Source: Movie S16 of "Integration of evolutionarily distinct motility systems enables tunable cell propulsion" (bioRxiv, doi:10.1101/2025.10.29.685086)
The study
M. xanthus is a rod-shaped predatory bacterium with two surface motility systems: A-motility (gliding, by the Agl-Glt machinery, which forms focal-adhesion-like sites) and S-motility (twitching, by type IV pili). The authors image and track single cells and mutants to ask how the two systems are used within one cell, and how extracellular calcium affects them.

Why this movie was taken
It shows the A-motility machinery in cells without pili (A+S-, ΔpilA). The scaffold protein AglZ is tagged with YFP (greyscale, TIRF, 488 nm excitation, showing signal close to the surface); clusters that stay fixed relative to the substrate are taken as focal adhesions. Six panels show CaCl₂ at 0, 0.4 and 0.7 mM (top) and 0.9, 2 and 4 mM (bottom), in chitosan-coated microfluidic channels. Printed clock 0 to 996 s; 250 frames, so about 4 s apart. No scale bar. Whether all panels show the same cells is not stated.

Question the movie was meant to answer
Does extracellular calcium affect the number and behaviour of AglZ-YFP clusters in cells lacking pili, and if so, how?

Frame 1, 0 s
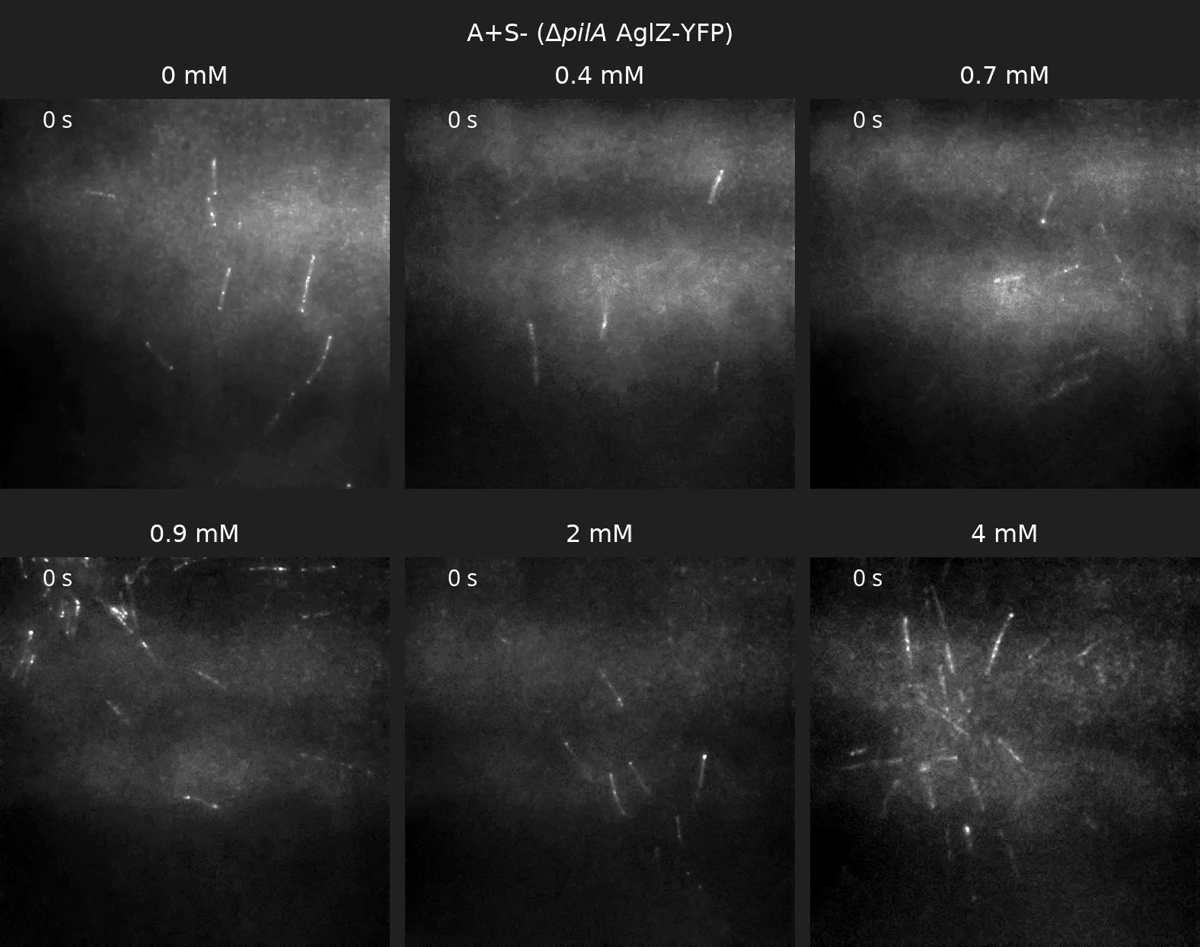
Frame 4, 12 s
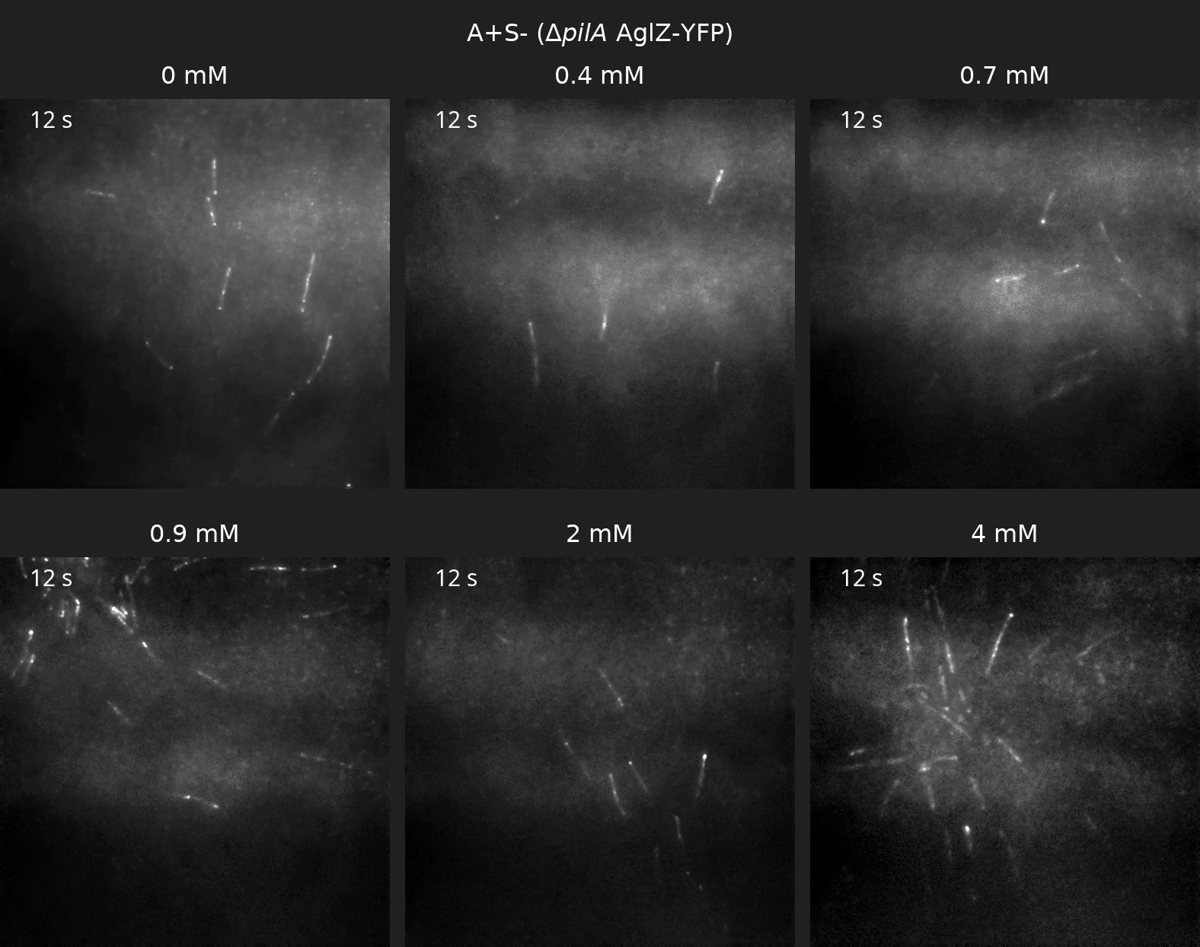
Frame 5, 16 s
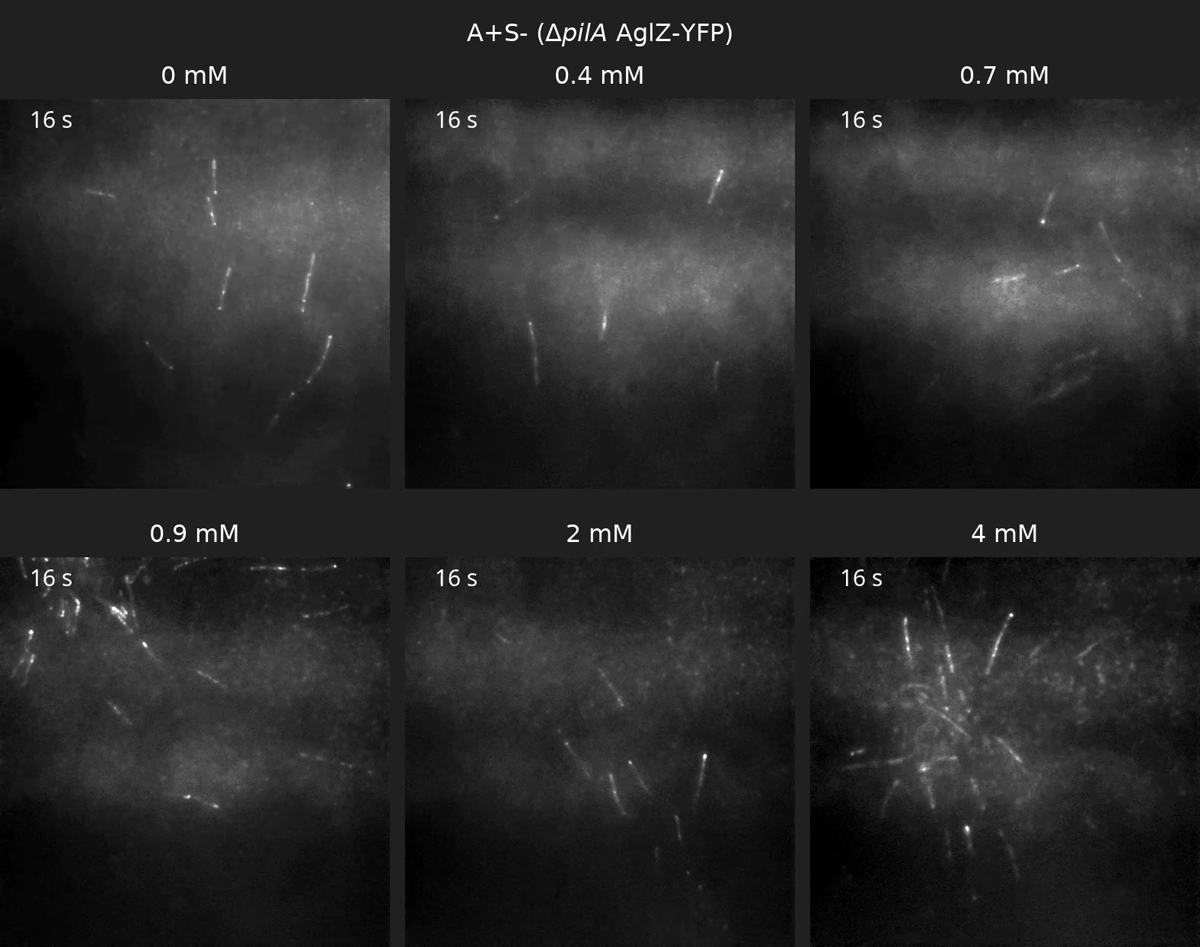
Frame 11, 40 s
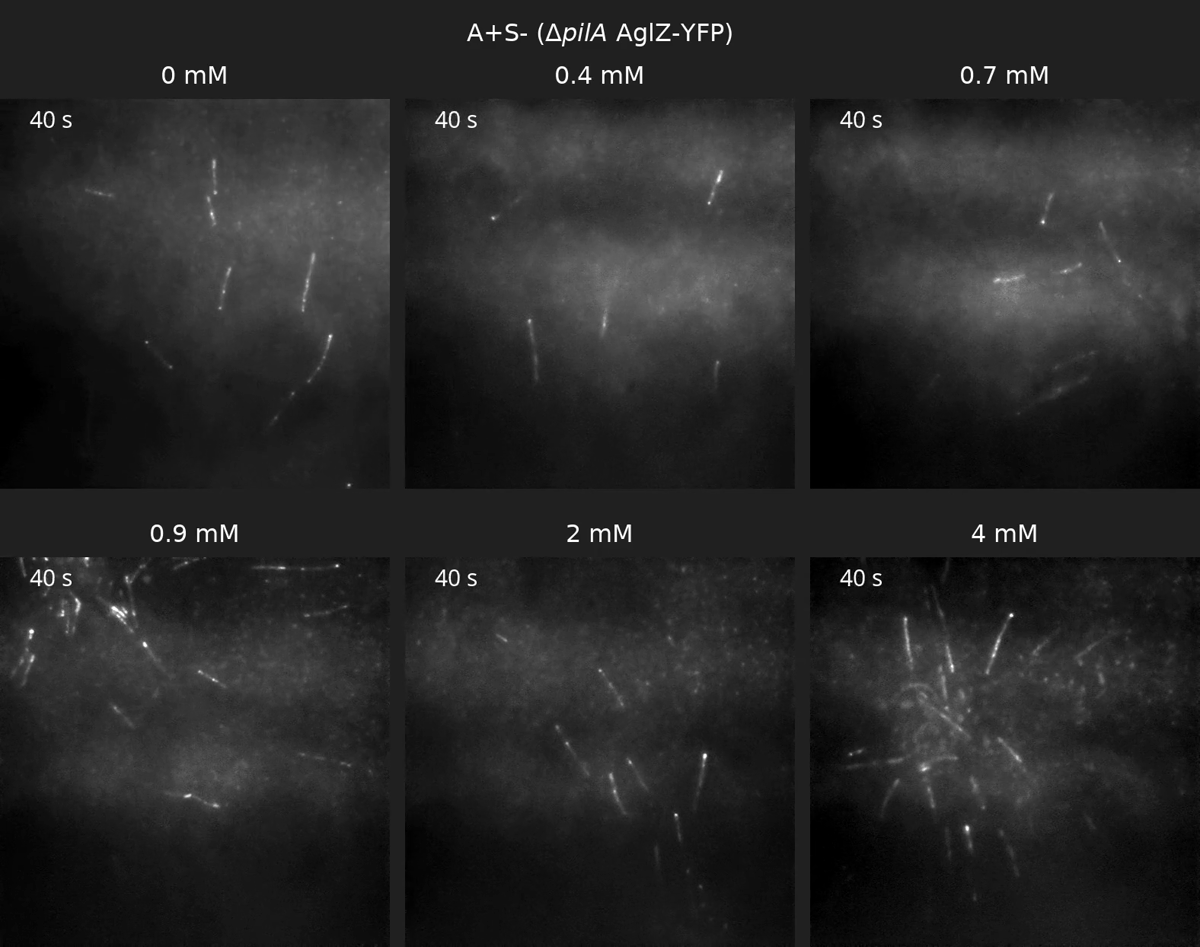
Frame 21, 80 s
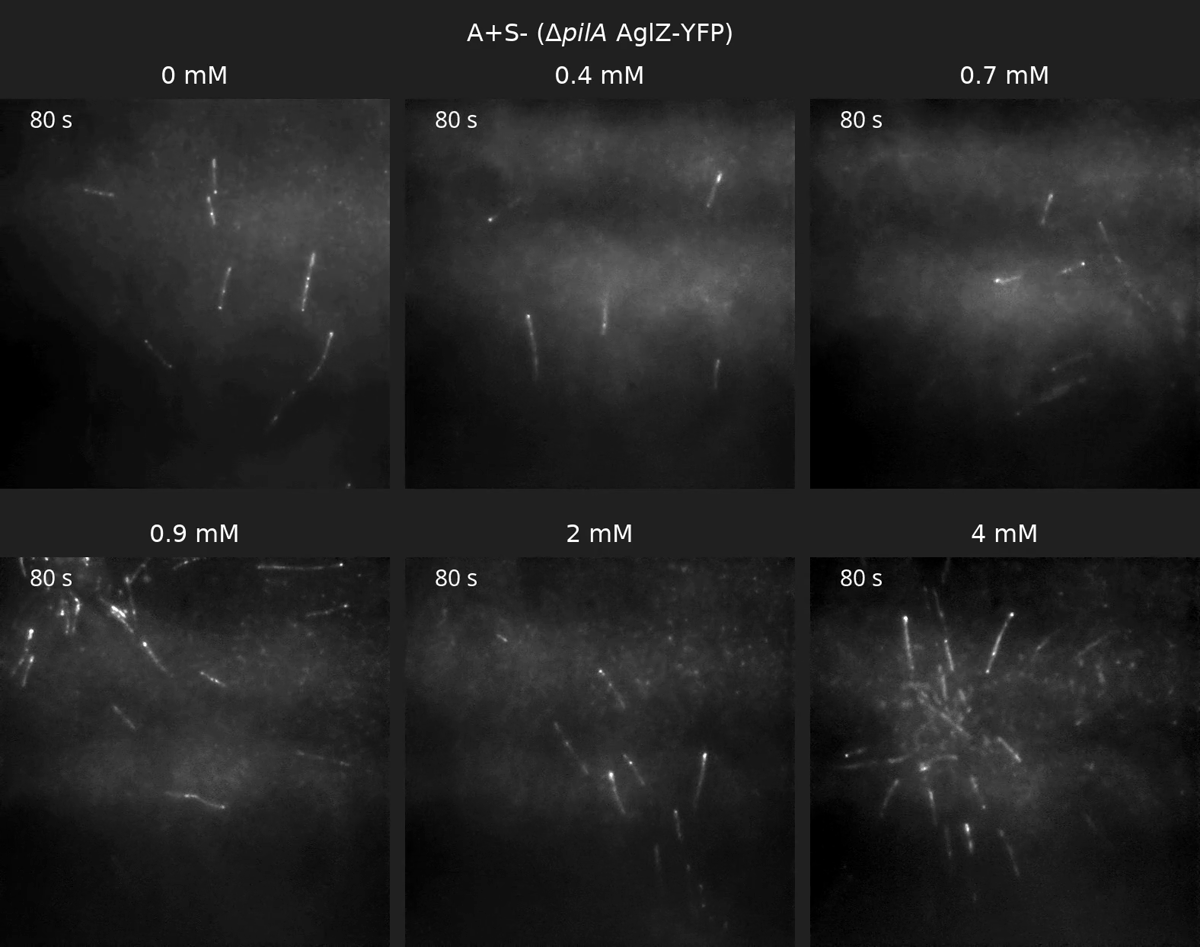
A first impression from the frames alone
Gliding for over half a body length with a co-moving leading AglZ focus and no visible fixed focus, then a switch to a fixed focus without an obvious speed change. Seen: from 0 to about 540 s both ends advance together at a nearly steady pace, and the strong AglZ-YFP focus stays at the moving front. No comparable substrate-fixed focus is obvious along the body. Around 568-600 s the leading focus fades and a body focus appears toward the rear. It holds its place until about 908 s while the rear closes on it, yet the pace does not clearly change. Known: in the focal-adhesion model, propulsion comes from complexes that stay fixed to the substrate, and a polar cluster is a store. Inference: visible fixed AglZ foci may not limit propulsion here. Many dim or short-lived complexes could drive the cell, the polar cluster could itself slip while pulling, or the fixed focus could be a late, non-productive complex. Counting bright fixed foci would then miss the active motors.

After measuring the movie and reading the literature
Dim fixed anchors were there all along
One gliding bacterium that seemed to move with only a bright spot riding on its front end in fact also carried fainter spots that stayed put on the surface, as the usual anchor model of gliding expects.

What cannot be tested comes first: AglZ brightness is not force, and one cell in compressed display frames cannot show whether a cluster drives movement. The claim kept is about presence only, in one cell.

Myxococcus gliding is thought to work like a row of feet: complexes marked by AglZ grip the surface and stay still while the cell passes over them, and a bright cluster rides at the leading pole. The first reader saw a cell at 0.4 mM calcium that appeared to glide for nine minutes with only the riding cluster, then gain a fixed one with no change of pace.

The bright features are real. The leading focus rides forward by about one cell length and fades, and by about 560-580 s a strong body focus is in place that holds to the end.

The absence of earlier fixed foci is not. A substrate-frame kymograph shows several dim streaks that stay put. In 6 of 6 windows from 8 to 640 s the body pattern 80 s later matches better at the same place on the surface than at the same place in the cell, including 400-560 s (0.50 against -0.19). The polar focus gives the opposite result and the late focus the same one, so the measurement recognises both kinds. Drift and illumination are too small to explain it.

Against this, strict tracking loses fixed foci in up to 49% of frames at 400-540 s, a velocity scan there gives 3.0 px/min against the cell's 4.3, and the front half of the body is weakly fixed at 400-560 s (0.17).

Nor was the pace steady: about 6 px/min before 240 s, 2 at 240-320 s, about 4 until 720 s. No abrupt change accompanies the late focus, but fixed foci preceded it, so none is required.

Movie S1 shows the same arrangement. A second 0.4 mM cell shows it at 200-400 s and is ambiguous before. The paper plots fixed streaks at 0.4 mM (Fig. S4d), about 16% of cell-images with no static cluster (Fig. 2d) and cluster number against speed (Fig. 4k), where the replicates disagree (Fig. S4f). Earlier work describes the polar cluster plus fixed body clusters, and finds Glt proteins absent from the polar AglZ.

My inference is ordinary focal-adhesion gliding, with early adhesions hidden by display contrast. Whether cluster brightness matters for speed stays open.

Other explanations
1. Propulsion without fixed foci, as the first reader proposed (about 4%). For: tracker gaps and the scan at 400-540 s. Against: substrate frame wins in every frame pair of the 400-560 s window (0.50 against -0.19). 
2. Polar cluster slips while pulling (about 3%). For: it co-moves throughout. Against: PMC4488436 finds GltA/GltB with AglZ in body clusters but not at the leading pole. Not tested here. 
3. Late bright focus is non-productive (about 3%). For: no abrupt speed change at its appearance. Against as an inference: fixed foci preceded it, so none is required. Force is not measurable here. 
4. Streaks come from fixed illumination or substrate fluorescence (under 2%). Against: background contrast under 0.6% at those rows; streaks appear and vanish under the cell.

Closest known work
Nearest: PMC11444678 (passages read): AglZ-YFP forms a bright leading-pole cluster plus multiple static body clusters on agar. Same pattern; differs in surface. PMC4488436 (passages read): complexes assemble towards the leading pole, stay fixed, disassemble towards the lagging pole, and Glt proteins join AglZ in body clusters but not at the pole; two-colour, 60 s intervals. PMC4014417 (passages read): elastic focal-adhesion mechanics, stationary AglZ clusters. PMC9120999 (passages read): review of stationary, directed and diffusing motors. Left as new: nothing of principle; only one cell's history on chitosan at 0.4 mM calcium.

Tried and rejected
Threshold-based edges locked on to noise; their slopes were replaced by the polar-peak track and sigmoid rear fits (80% accepted). Whole-panel registration can be held at zero by the border and clock, so background patches were used. Shear-scan variance ratios are only 1.3-1.5 in three of the four pre-540 s windows; frame correlations by window were added. Eight other S16 cells were kymographed; several reverse, cross or leave the line and were not counted, so no population rate is claimed. The automatic polar track of the second 0.4 mM cell jumped to a body focus after about 400 s, so its later windows in a check are discarded. Searches: checks.

